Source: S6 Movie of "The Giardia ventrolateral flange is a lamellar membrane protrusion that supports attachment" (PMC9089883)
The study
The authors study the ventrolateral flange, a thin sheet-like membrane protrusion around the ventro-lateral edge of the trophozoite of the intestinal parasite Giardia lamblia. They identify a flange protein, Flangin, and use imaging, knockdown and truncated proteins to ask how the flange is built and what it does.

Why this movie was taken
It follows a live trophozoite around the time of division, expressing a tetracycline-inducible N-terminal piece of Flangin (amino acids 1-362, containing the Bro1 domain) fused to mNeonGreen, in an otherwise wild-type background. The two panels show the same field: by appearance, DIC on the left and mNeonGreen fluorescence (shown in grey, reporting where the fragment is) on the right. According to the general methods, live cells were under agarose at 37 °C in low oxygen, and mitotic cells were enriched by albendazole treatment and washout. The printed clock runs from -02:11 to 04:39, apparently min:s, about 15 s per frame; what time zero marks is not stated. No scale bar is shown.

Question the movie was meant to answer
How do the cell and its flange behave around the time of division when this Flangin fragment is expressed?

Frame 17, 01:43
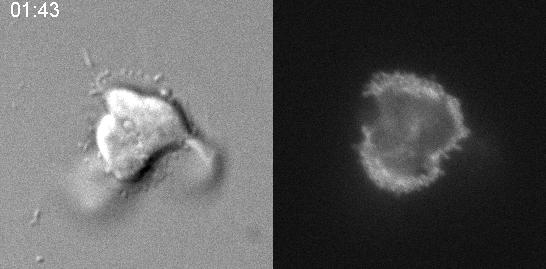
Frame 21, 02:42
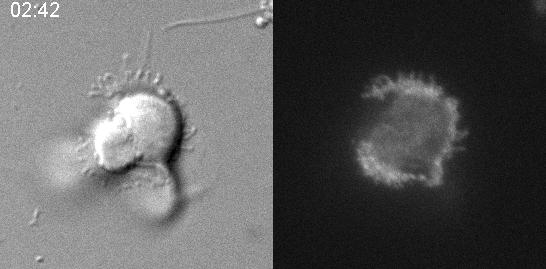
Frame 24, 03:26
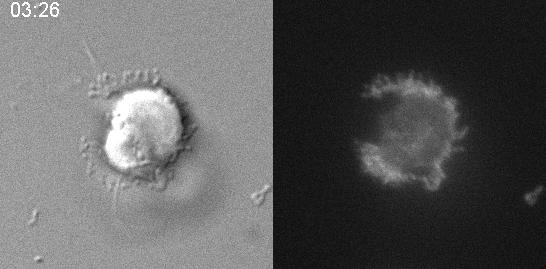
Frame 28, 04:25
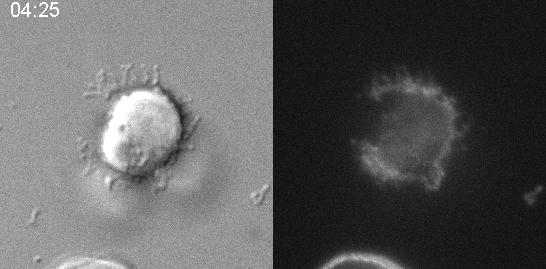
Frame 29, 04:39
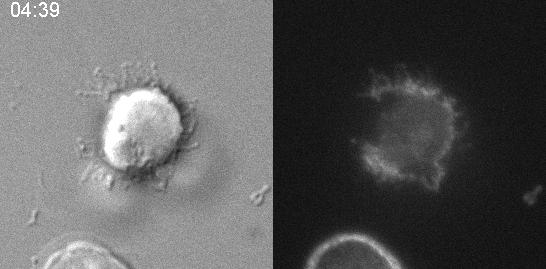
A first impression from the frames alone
A piece of flange keeps its shape, place and label after the cell body has withdrawn from behind it. By 02:13 to 02:42 the body has pulled away and a dark gap separates it from the tail part of this arm, yet that part keeps its curve, position and fragment label for the remaining two minutes. A passive membrane fold should collapse or be drawn back with the body. The flange therefore probably has its own stiff scaffold and its own hold on the substrate, and the fragment is probably bound there rather than exchanging freely with the cytoplasm. That would make an unresorbed flange an effective tether on the daughters. The notes mention the gap but do not use it as evidence for mechanical independence or slow exchange. Bleaching and lack of z-sections limit the claim.

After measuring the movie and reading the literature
Flange tip stays put after body pulls away
In one Giardia cell that fails to divide while making a piece of the protein Flangin, the tail end of one side of its skirt-like edge stays in place for over two minutes after the cell body has pulled away from behind it, although it had already been drawn inwards and frayed, and is still joined to the rest of the edge.

The tests that would decide the mechanism are missing: no contact imaging, z-stack, cutting, or FRAP of the fragment exists for this cell. What follows is one cell and, for the main point, one of its two flange arms.

Giardia normally resorbs its flange as it divides. In this cell, which makes the Flangin 1-362 fragment, it does not. The inner edge of the tail part of the upper arm holds at y 98-101 from frame 17 to 29 while the body's edge retreats from y 96-101 to 138-142. The space between has near-background DIC and 22-27% of body fluorescence in its middle columns, so thick cytoplasm there is unlikely. The arm's fluorescence pattern correlates 0.87-0.94 with frame 21, against 0.14-0.29 in an empty box.

Much limits the wording. The deep gap occupies 1-2 of 36 sectors around the cell; the other arm's tail shows none. The arm was drawn in by about 10 px and became toothed before it froze. Its tips later move outwards about 3 px, and in DIC its match to frame 21 falls to 0.49 with a shift of up to 4.2 px. It is still joined to the front rim. The S6 legend already says the flange width increases as projections form.

A hold on the substrate is the likeliest cause, by inference: TIRF of other, attached cells places the flange on the glass, and rounding animal cells leave tethered retraction fibres. Agarose or the attached rim could do the same, and a stiff scaffold is not required. Slow exchange of the fragment is untested: arm, rim and body lose label in the same proportion from frame 23 to 29 (0.74-0.77), as uniform bleaching alone would give, and from frame 19 the tail arm loses the most. The FRAP in the paper used full-length Flangin.

Of five other movies, only S7, the second fragment cell, gives a partial repeat: a flange loop stands off the bridge for about half a minute, then disappears. So the lasting strip is 1 of 2 fragment cells, and the S7 loop speaks against permanent independence. In S1, with full-length Flangin, no strip lasts.

The source already reports the stabilized flange, failed lift-off, projections (6 of 21 cells) and failed division, and discusses a static scaffold and adhesion. Fig 4C even shows the notch. What is left is a small unremarked detail, seen in one arm of one cell.

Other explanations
(a) Held by its own internal scaffold without strong adhesion, about 15%. For: full-length Flangin shows little FRAP recovery. Against: the arm was drawn in and toothed before freezing; S7's loop collapsed; the source calls the flange thin and flexible.
(b) Agarose confinement, support from the still-joined rim, or a stressed cell that has stopped remodelling, about 25%. For: arm joined to rim; the source says fluorescence filming sometimes stalls cytokinesis, likely through oxidative stress. Against stress alone: motion in the flagellar box was above background in several late frames, though near background in others, and 32% of cells of this line fail with DIC alone.
(c) Out-of-focus cytoplasm filling the gap, about 5%. Against: both channels. A thin sheet poor in label is not excluded.
(d) Slow exchange of the fragment is a separate claim and is not testable here: uniform bleaching gives equal decline whether exchange is fast or slow, and the somewhat faster early fall of the tail arm (0.55) is also explicable by thinning or focus.

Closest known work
Nearest: PMC9089883 (source, opened). Same movie, stabilized flange, projections, no lift-off, stable full-length Flangin. What is left as new: only that the body leaves the tail part of one arm behind an almost empty gap, in one cell.
PMC7614879 (passages opened): rounding animal cells remain attached by actin-rich retraction fibres tethered at their tips. Similar geometry; different organism and integrin-based adhesion.
PMC3150270 (passages opened): TIRF of Giardia, flange flat against the substrate. No division and no strip left behind.
PMC12887596 and PMC10165398: abstract openings only, not opened; retraction fibres in Dictyostelium and in detaching animal cells.

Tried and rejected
Debris drift tracking: correlations too low. Signal decay as a measure of exchange: cannot separate binding from uniform bleaching. DIC threshold for the body edge failed in frames 19 and 23-29, so the fluorescent edge and DIC gap box were used. 'Lower arm' intensity ROI unstable, not used. DIC texture onset disturbed in frames 19-21, probably by a passing flagellum. A second gap behind the other arm was looked for and not found at the tail; only a partial dip at the lower front. My first report gave some gap percentages wrongly (63-66% before separation; 51-93% at the front); they are corrected here from a check. Sizes are in pixels because the movie has no scale bar.

